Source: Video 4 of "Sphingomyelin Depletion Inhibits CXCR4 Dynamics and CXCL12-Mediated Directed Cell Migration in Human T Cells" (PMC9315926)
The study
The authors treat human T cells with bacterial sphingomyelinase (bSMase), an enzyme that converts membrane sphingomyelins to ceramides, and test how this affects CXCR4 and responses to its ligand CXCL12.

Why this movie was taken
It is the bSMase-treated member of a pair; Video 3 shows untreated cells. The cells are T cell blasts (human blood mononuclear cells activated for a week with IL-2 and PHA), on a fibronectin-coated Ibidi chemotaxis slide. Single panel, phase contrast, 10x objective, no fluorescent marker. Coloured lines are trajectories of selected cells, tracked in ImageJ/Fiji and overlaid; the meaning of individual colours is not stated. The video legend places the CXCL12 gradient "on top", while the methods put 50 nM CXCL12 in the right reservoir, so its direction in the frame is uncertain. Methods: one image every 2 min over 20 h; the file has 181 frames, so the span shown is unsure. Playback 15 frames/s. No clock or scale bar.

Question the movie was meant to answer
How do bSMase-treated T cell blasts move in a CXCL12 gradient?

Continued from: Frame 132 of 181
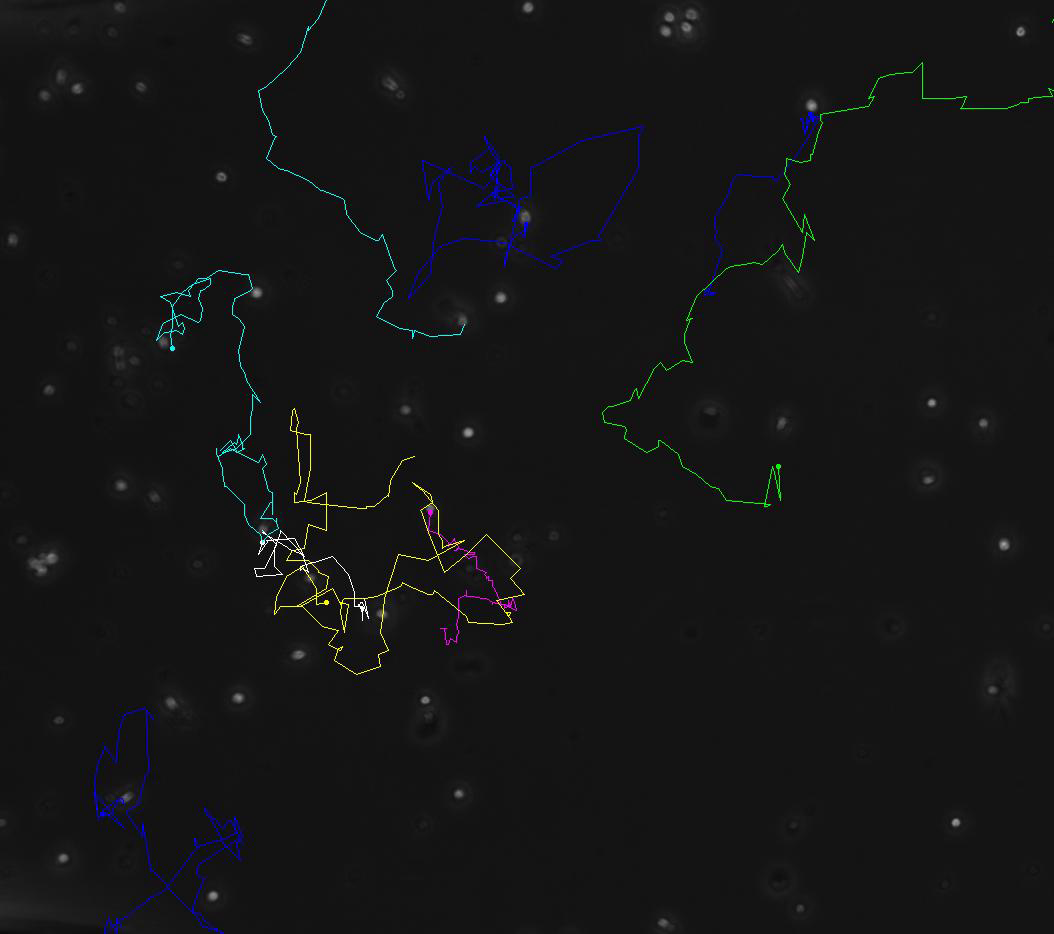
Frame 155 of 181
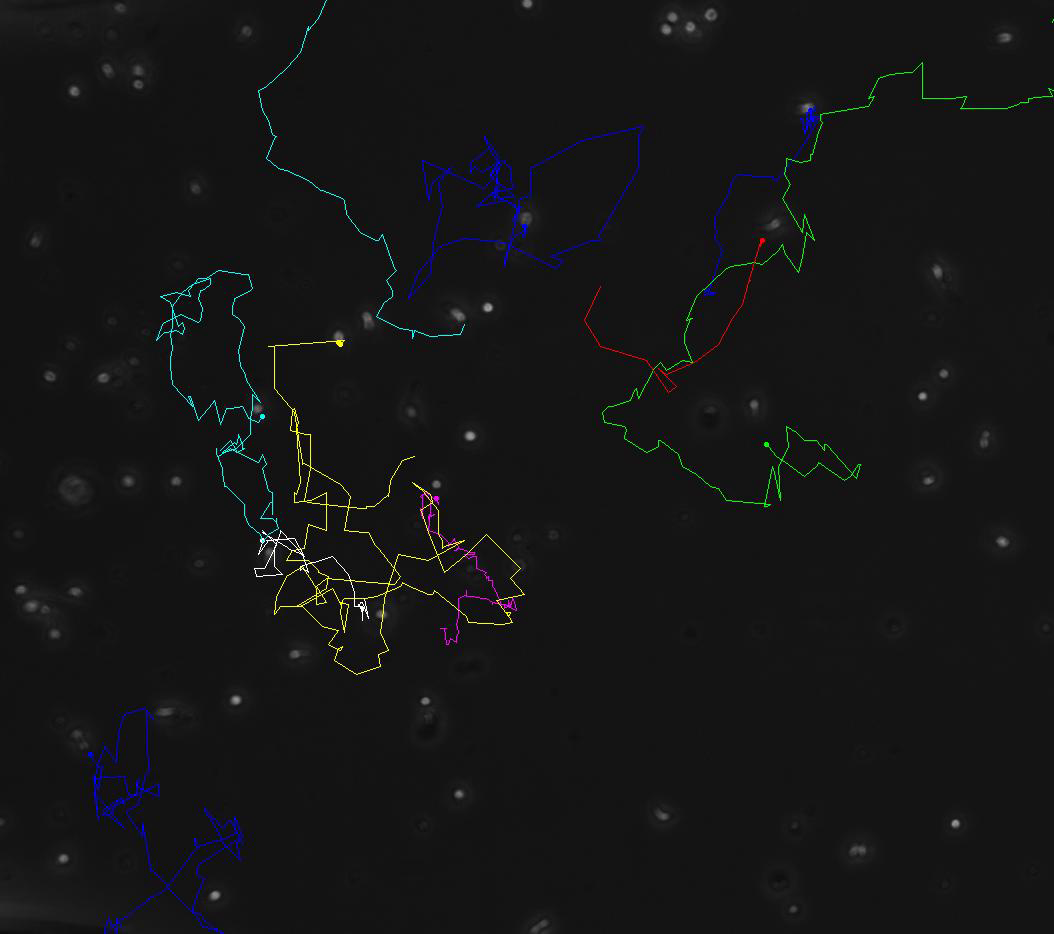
Treated blasts are still leaving rest and starting new runs this late, so their crawling machinery remains usable. The U-turning cell ends its local searching: it goes right, turns back up and left, then climbs well past its earlier range, probably after a stable front forms. At frames 152–153 it meets an untracked cell; they shift right together, then separate by frames 154–155. The contact may have redirected it, and after it the two identities are uncertain. A newly tracked cell goes down, hesitates, then runs up and right, often as a broad, faint body with a brighter compact part.

These runs would suit either candidate gradient direction, but the newcomer goes right and then back left, the looping left-hand cell descends before turning right, and the lower-left cell moves up and left. The central group stays put. No shared bias appears.

The left-edge clump opens, re-tightens, shifts and finally comes apart into sharp, round cells still joined by faint strands. A purely floating, tumbling aggregate would not be expected to end this way; spread members pulling on the others through reversible, perhaps LFA-1-based, contacts fit better.

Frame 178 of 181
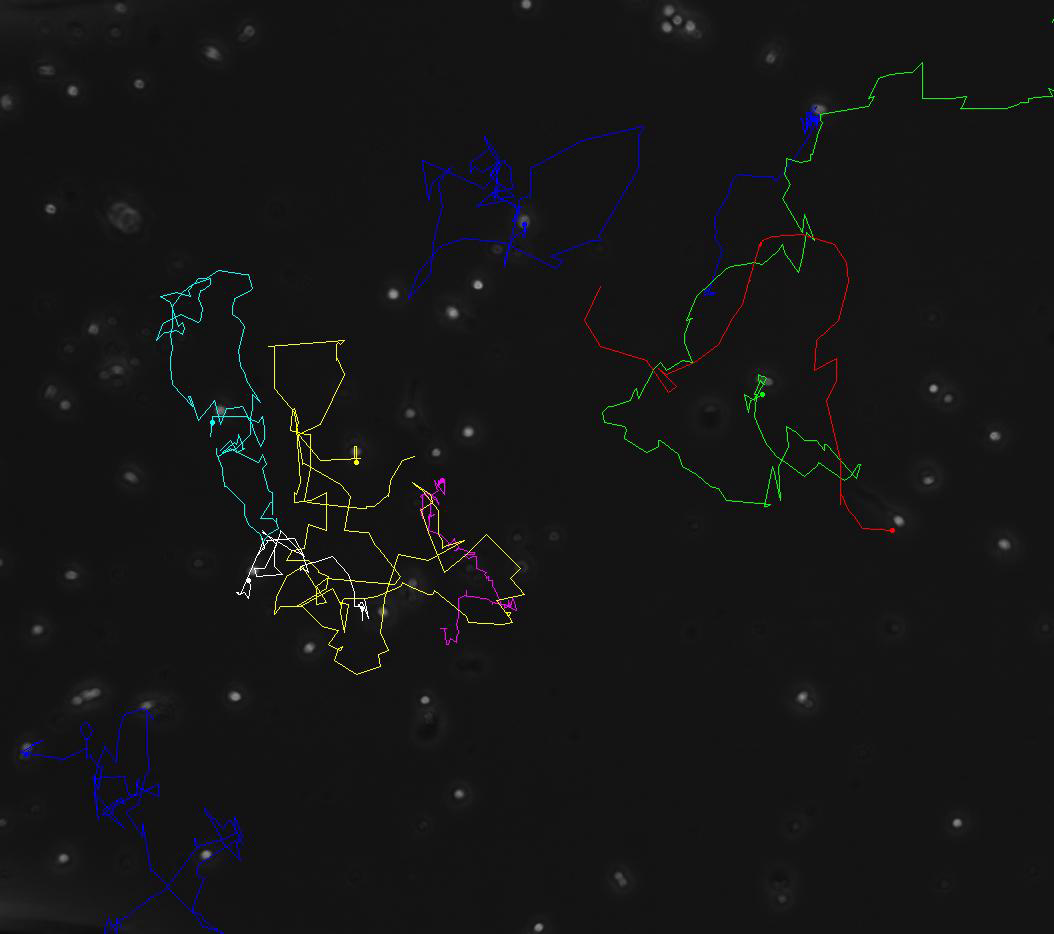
The treated blasts still crawl near the end of the movie, but they keep undoing their own progress. The cell that had been running up and right curves over without stopping and then runs well down through the right half, ending below where it set out. That smooth turn suggests an existing actin front being re-aimed rather than polarity collapsing. The cell now carrying the U-turner's track also gives back much of its climb, turns right and stalls; it stays visible just ahead of its marker all the way down, so this return is real, although the earlier contact leaves its identity open. The apparent agreement at frame 155 was therefore transient.

The newcomer climbs, then jitters, while the lower-left cell runs left after about frame 170. The central group stays put. CXCL12 could still affect speed, but imposes no visible shared heading.

At the left, a large blurred doublet drifts and then rises quickly. It passes across attached cells at frames 171–173 without sweeping them along, so it is probably floating, and the current that carries it does not drive the crawlers. The upward runner's track vanishes because tracking ended, not because the cell arrested.

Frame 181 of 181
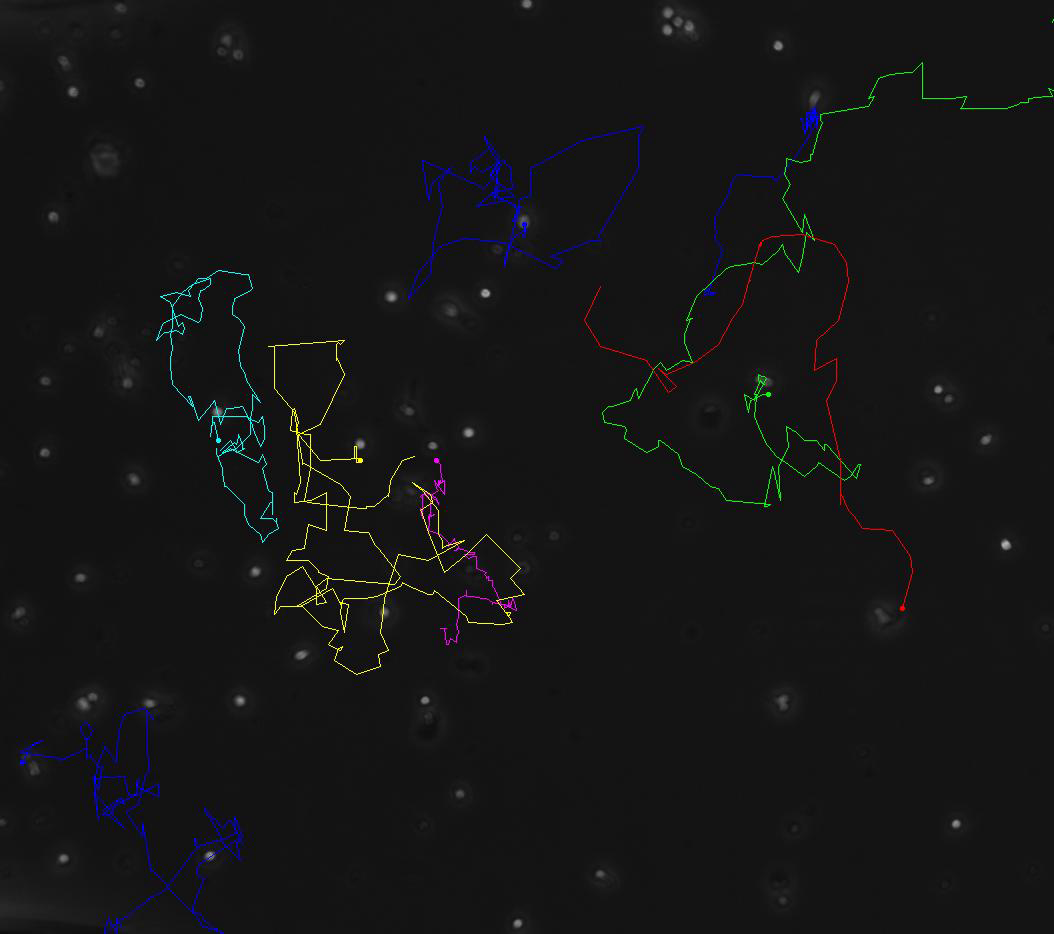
The treated blasts end the movie still able to polarise and crawl, with no common heading. The cell that had arced over keeps running down and then bends left, going from compact and elongated to broad and faint, probably because it spreads a wide, thin front while re-aiming. An untracked, broad and faint cell climbs away from the lower group by about three cell diameters per frame, the opposite way, with a bright spot inside its halo. Another untracked cell just below the central group also changes from bright and compact to broad and dim, which suggests flattening onto fibronectin, though focus could contribute.

Most others hardly move. The looping left-hand cell's marker slips down while the cell beneath stays put, so that short step is not migration. The path of the cell that left the lower group vanishes while the cell itself remains in place, so only its tracking ended. The blurred doublet hops upward in one step, then almost stops, as a loosely held floating pair might.

Across the movie, motility without sustained orientation would fit impaired CXCR4 gradient sensing after sphingomyelin loss. In the untreated Video 3, moving cells go mostly right and upward, so blasts can show a shared heading in this assay, but a weak gradient in this chamber would still look the same.

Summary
These T cell blasts crawl on fibronectin, probably through cycles of Rac-driven actin protrusion, integrin grip and myosin-driven rear retraction; CXCL12 acting through CXCR4–Gi could bias where the front forms. At one image every 2 min, 181 frames would span about 6 h, whereas 20 h would need nearly 7 min per frame, so speeds are uncertain. At frame 1 most treated cells are compact and round. By frame 24 a minority crawl, and by frames 47–70 some make long, sustained runs toward the top while others go down or leftward. Some of the longest steps are made by faint, spread cells that appear to drag round ones. From frame 93 to frame 131, tracked cells reverse, loop and pause, and a small group travels together before settling. New runs start by frame 155, but one curves back down by frame 178 and continues to frame 181. Two heavily looping tracks finish near their starting points despite long paths. Many cells hardly move throughout. Crawling, resting and repolarisation therefore persist after bSMase, but headings seldom last.

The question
Treated blasts move unevenly, mixing rest, local wandering and occasional persistent runs (frames 24, 70 and 155), so bSMase has not abolished motility. Tracking tracked and untracked cells together, treated cells that travelled show no reliable heading: 15 went left and 8 right, 14 up and 9 down. In the untreated Video 3 the same tracking gives 39 right and 6 left, 28 up and 17 down, and nearly all the authors' plotted cells end higher. The loss of the rightward bias holds under every tracking setting tried; the upward difference does not. A similar minority of cells is moving at any time in both movies. This fits the study's idea that sphingomyelin loss weakens CXCR4-guided orientation more than crawling itself. In other work, bSMase prevented human T cells on fibronectin from polarising CXCR4 to a leading edge and reduced their chemokine-induced motility [PMC2757718]; here some cells still polarise. One movie per condition, sparser treated cells, a possible weak gradient in this chamber, drift of loose cells and the unsettled gradient direction limit the comparison.

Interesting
First, early upward runs give way to looping. Orientation could fade as the gradient decays or receptors internalise. Confidence is low with so few movers. Tracking all cells blind, with a fluorescent tracer for the gradient and CXCR4 surface staining over time, would test this.

Second, resting cells can start running (frames 47, 70, 93 and 155) and runners can stop, as one does just after meeting another at frames 65–67, while some neighbours stay fixed from frame 1 to frame 181. This could reflect switching between polarity states, with some cells dead or unable to adhere. Switching is fairly clear; its cause is not. A viability dye and a live actin reporter with integrin-activation staining would separate these.

Third, cell contacts are reversible: the top cluster is tight at frame 1, pulled apart at frames 47–70, tight at frame 93, open at frames 116–155 and compact again at frame 181. A faint cell darts from the left-hand crowd with round cells attached (frames 22–24), a round body follows the runner to frame 68, and a central group moves as a unit around frame 93. Adhesion through LFA-1–ICAM-1 may allow this towing. Confidence is high for reversibility and moderate for towing; LFA-1 blockade and mixed-colour cells would test it.

